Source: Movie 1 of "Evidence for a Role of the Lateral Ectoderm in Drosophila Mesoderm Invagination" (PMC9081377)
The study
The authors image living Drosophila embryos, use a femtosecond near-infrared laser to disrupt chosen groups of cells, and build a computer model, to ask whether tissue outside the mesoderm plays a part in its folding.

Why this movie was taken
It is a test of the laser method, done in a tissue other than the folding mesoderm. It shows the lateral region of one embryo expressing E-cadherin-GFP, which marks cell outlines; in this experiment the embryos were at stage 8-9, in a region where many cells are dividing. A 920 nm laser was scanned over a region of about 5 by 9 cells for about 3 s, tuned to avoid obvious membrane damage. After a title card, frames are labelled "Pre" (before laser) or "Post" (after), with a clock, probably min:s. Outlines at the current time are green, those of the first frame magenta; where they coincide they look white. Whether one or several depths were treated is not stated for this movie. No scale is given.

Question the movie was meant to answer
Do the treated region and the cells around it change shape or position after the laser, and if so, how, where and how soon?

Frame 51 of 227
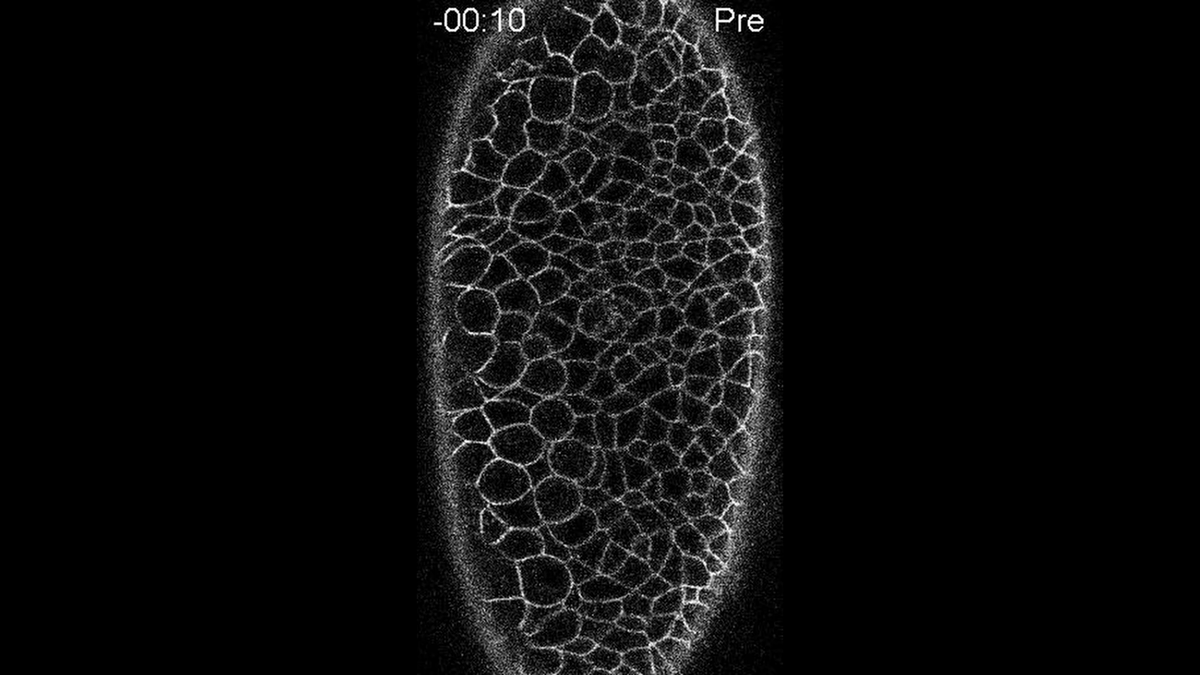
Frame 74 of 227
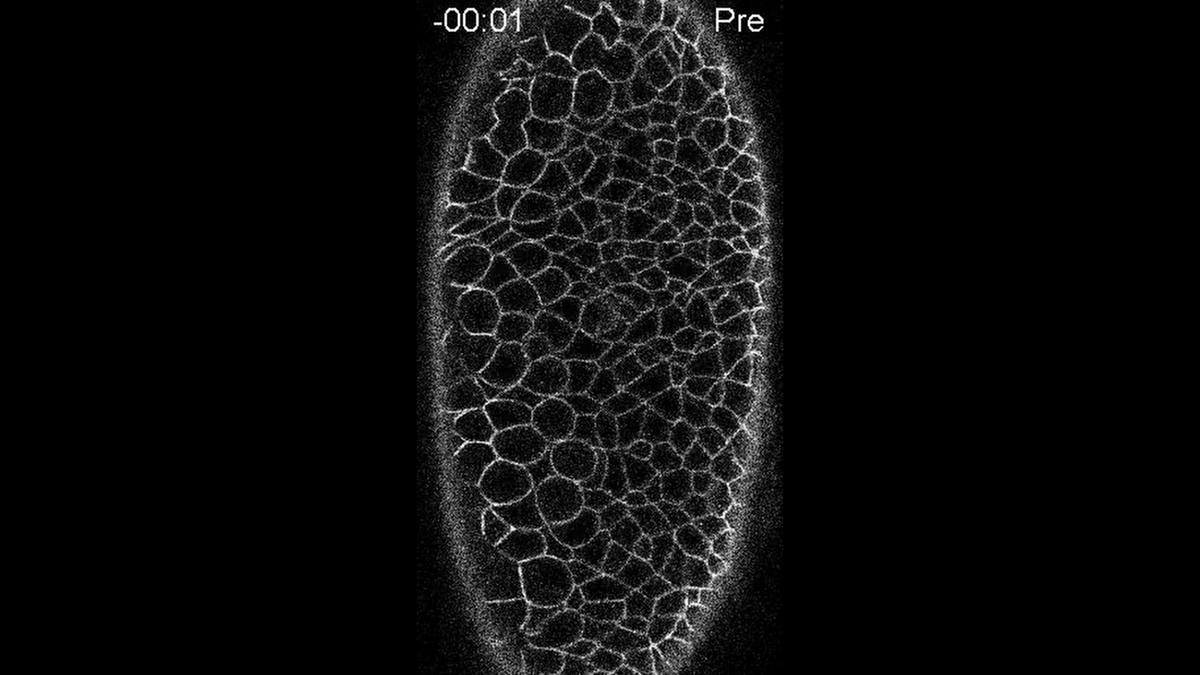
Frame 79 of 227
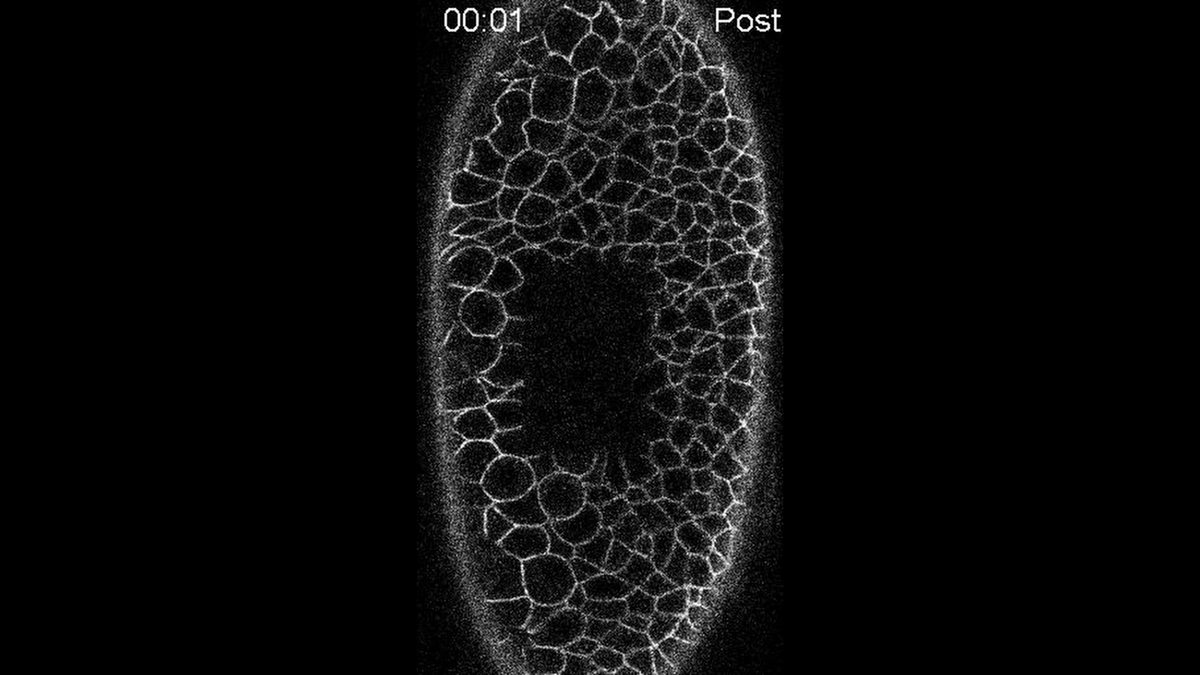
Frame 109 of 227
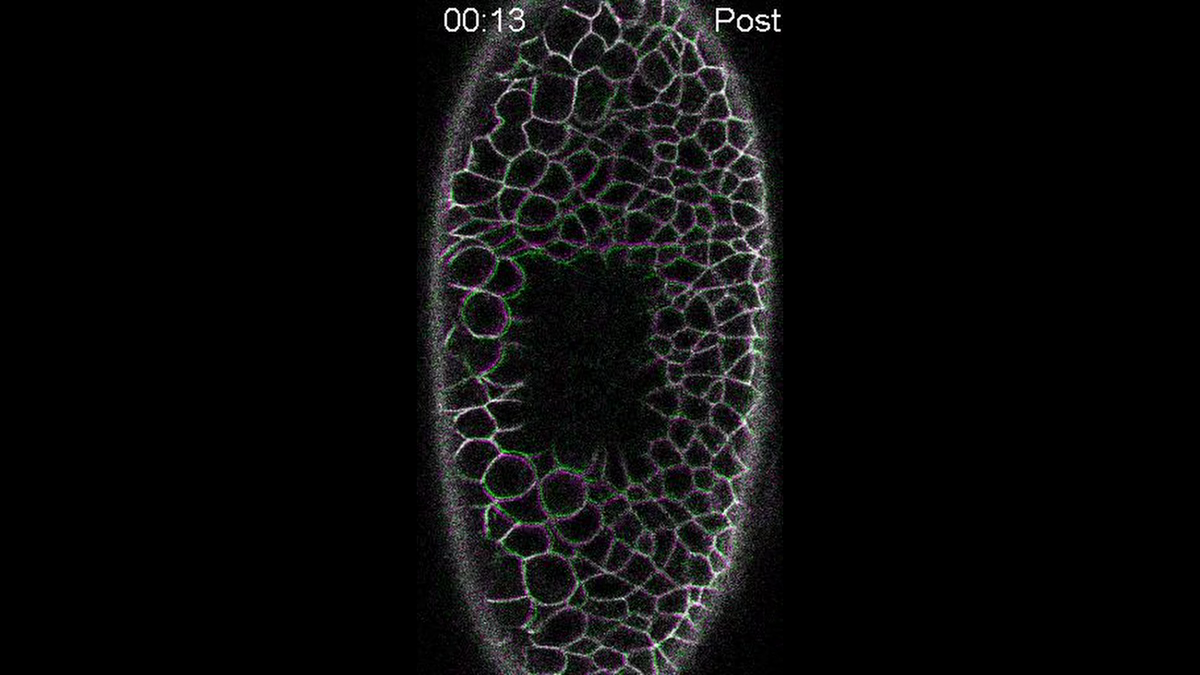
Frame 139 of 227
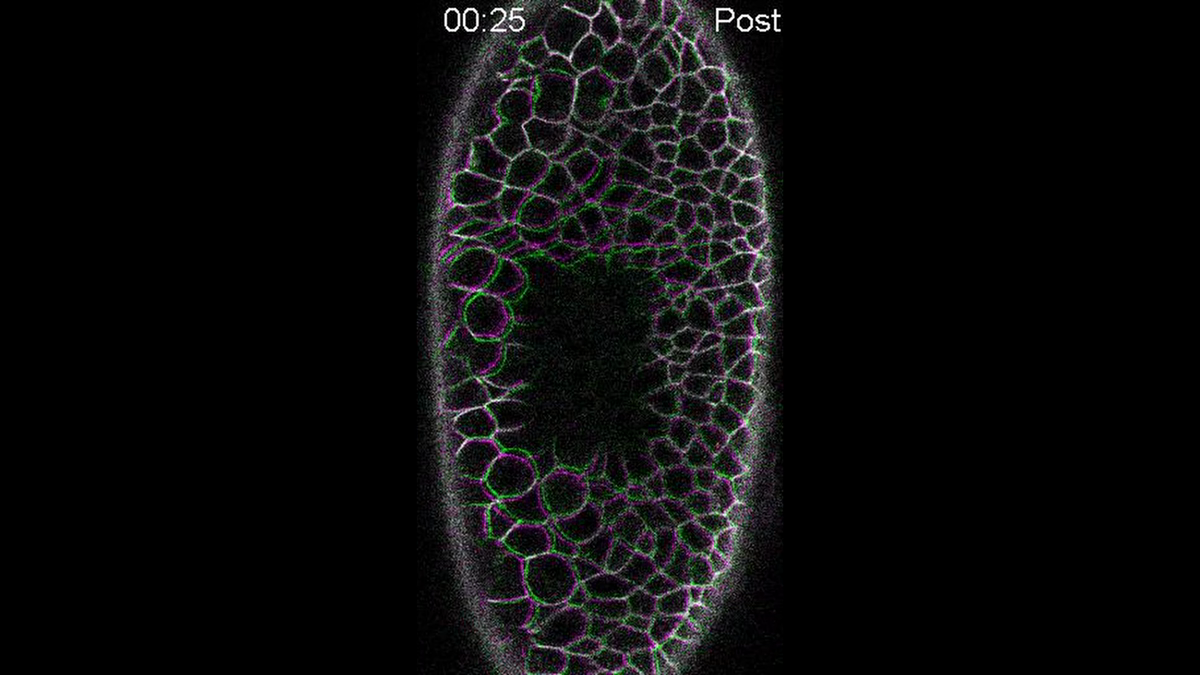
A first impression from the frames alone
About two-fifths of the closure is over before the first post-laser image, and the post-laser overlay hides it. Earlier measurements put the rows bordering the patch 3-4% closer between the last pre-laser and first post-laser frames, out of nearly 9% finally. The overlay reference is the first post-laser frame, so its coloured offsets omit this step. The clock runs only from about -1 to +1 s, although the scan is said to last about 3 s, so the clock may leave out treatment time and the true speed of the step is unknown. A fast step followed by a roughly 25 s creep would suggest two processes: elastic release, then viscous relaxation. The step could instead be gradual movement during the scan, or a brief contraction caused by the laser.

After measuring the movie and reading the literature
Two-fifths of the closing precedes the first "after" picture
In one laser-treated fly embryo with dividing cells, the cell rows at the two ends of the patch had already moved about 40% of their final inward distance before the first "after" picture, where the movie's overlay begins; the clock leaves out the treatment time, so the speed and cause of this first movement are not known.

What is missing comes first: no timestamps, no images during the scan, no uncompressed control at this stage. The size of the step can be measured; its speed and cause cannot.

A laser was swept over a block of dividing ectoderm in a fly embryo to ask whether that tissue is compressed. If it is, weakening the block should let its neighbours move in. They do, and the paper says so. The first reader noticed that much of this is over in the first image after treatment.

That is correct for this embryo. The rows at the two ends had approached by 7.5 px in the first Post image, out of 19.3 px finally, 39%; a second point set gave 40%. Across the short axis the step was 3.8 px, about half of the maximum. Frame-to-frame scatter was below 0.2 px, earlier drift went the other way, and an imposed shrinkage was recovered. Three of four sides step clearly; the right side barely moves.

The overlay hides this because its reference is the first Post image. The clock hides the duration: ten Pre images, a black placeholder at zero, then Post images. Figure 5D and Supplementary Figure 2 also begin at the first Post image.

Movie 2 gives a comparison, not a matched control: its embryos are younger and the treated depth differs. Counting all, 2 of 3 treated embryos step inward. At 5-10 min the step is 35% of final narrowing but only 15% of final shortening. At 0-5 min it is absent across the width and slightly outward along the length. This speaks against an automatic contraction caused by the laser, but a stage-specific response remains possible. Untreated rows also moved in all three, by about 0.3-0.5%.

Two mechanical processes do not follow. The recorded part fits one exponential, which run backwards reaches zero 8-9.5 s before the first Post image along the length but 3-5.5 s across the width. The scan took about 3 s and the restart delay is not given. With 3 s, a quarter of the long-axis closure would need something faster; with 8 s, almost none. Drift did not settle it. Recoil in another fly tissue is also described by a weak power law, fast at first without a second process.

The result is mainly a correction. In the two embryos that close, amplitude counted from the first Post image misses 15-50% depending on axis, and initial speeds are not truly initial. The direction of the paper's conclusion is unchanged. Timestamps of the last Pre and first Post images are the next thing to obtain.

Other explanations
1-3 divide the kinetics, given a real recoil.
1. Separate elastic snap, then viscous creep (about 25%). For: a 3 s interval leaves unexplained excess. Against: an interval of 8-9 s or a non-exponential law removes it; tau depends on axis, window and embryo.
2. One continuous process without a single time constant, such as a weak power law (about 45%). For: used for fly amnioserosa recoil in PMC3997421. Against: not fitted here, and no data inside the interval.
3. One exponential and a long interval (about 30%). For: long axis reaches zero at 8-9.5 s. Against: short axis reaches zero at 3-5.5 s, so one sharp onset does not fit both axes.

4. Active contraction, heating or shrinkage caused by the laser (about 30%, cutting across 1-3). For: no uncompressed stage 8-9 control; authors say active behaviour could contaminate the first 15 s. Against: 1 of 1 early embryo did not step inward, but at another stage and depth. A stage-specific response is not excluded.

5. Stage or focus shift, or drift (under 5%). Against: convergence from three sides, Pre drift of opposite sign. A contribution to the small right-side and far-tissue movement is possible; far bottom tissue jumped about 1.6 px sideways.

6. Tracking bias from missing cells (under 5%). Against: central patches were kept off the dark block, the synthetic test is recovered, and a similar block at 0-5 min gives no inward step. The synthetic test did not include a dark block.

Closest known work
Nearest is PMC9081377 (source, opened): same experiment, inward recoil reported, curves started at the first Post image.

PMC12527948 (opened, passages): fly trunk-germ laser cuts; distance across the cut falls immediately and is read as compression; 200 ms imaging. Same sign and reasoning. Differs: cut line, not a block; compression attributed to germ-band extension; no fast-and-slow split in the passages read.

PMC3997421 (opened, passages): amnioserosa recoil measured from the last frame before ablation to 3 s after, with power-law and exponential fits. It uses the baseline missing here; tensile, outward recoil.

PMC10366990 (opened, passages): protocol comparing the frames just before and just after the cut; tension only.

PMC11165716 (opened, passages): dividing neighbours compress fly ectoderm. Supports the proposed cause; no inward recoil of this kind in the passages read.

PMC8896829 (abstract only): background.

Left as new: only the size of the step omitted here (39-40% of long-axis closure, 1 embryo) and its presence in 2 of 3 embryos. Hidden early recoil as such, and the remedy of a pre-cut baseline, are known.

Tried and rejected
Interval from drift of distant tissue: Pre and Post velocities disagreed (2.4-3.6 against 7.6-9.8 s in Movie 1; negative from Pre velocity at 5-10 min), because distant tissue also recoils. Rejected as a clock.

Two-exponential and power-law fits: not attempted, since no image falls in the interval and the fast term would be set by the assumed interval.

Raw green channel as current image: fine noise correlated 0.43-0.67 with the reference; corrected with grey frame 79, leaving -0.08 to 0.23 in tested frames. Frame 79 itself needs no correction, so the step is unaffected.

First tracking pass with fixed search lost late points; replaced by frame-to-frame priors. Still 37 of 229 points are poor by frame 226, so final values, mainly short-axis, are less certain than the step.

Searches for two-phase recoil, compressed epithelia and laser hole drilling gave no closer paper.

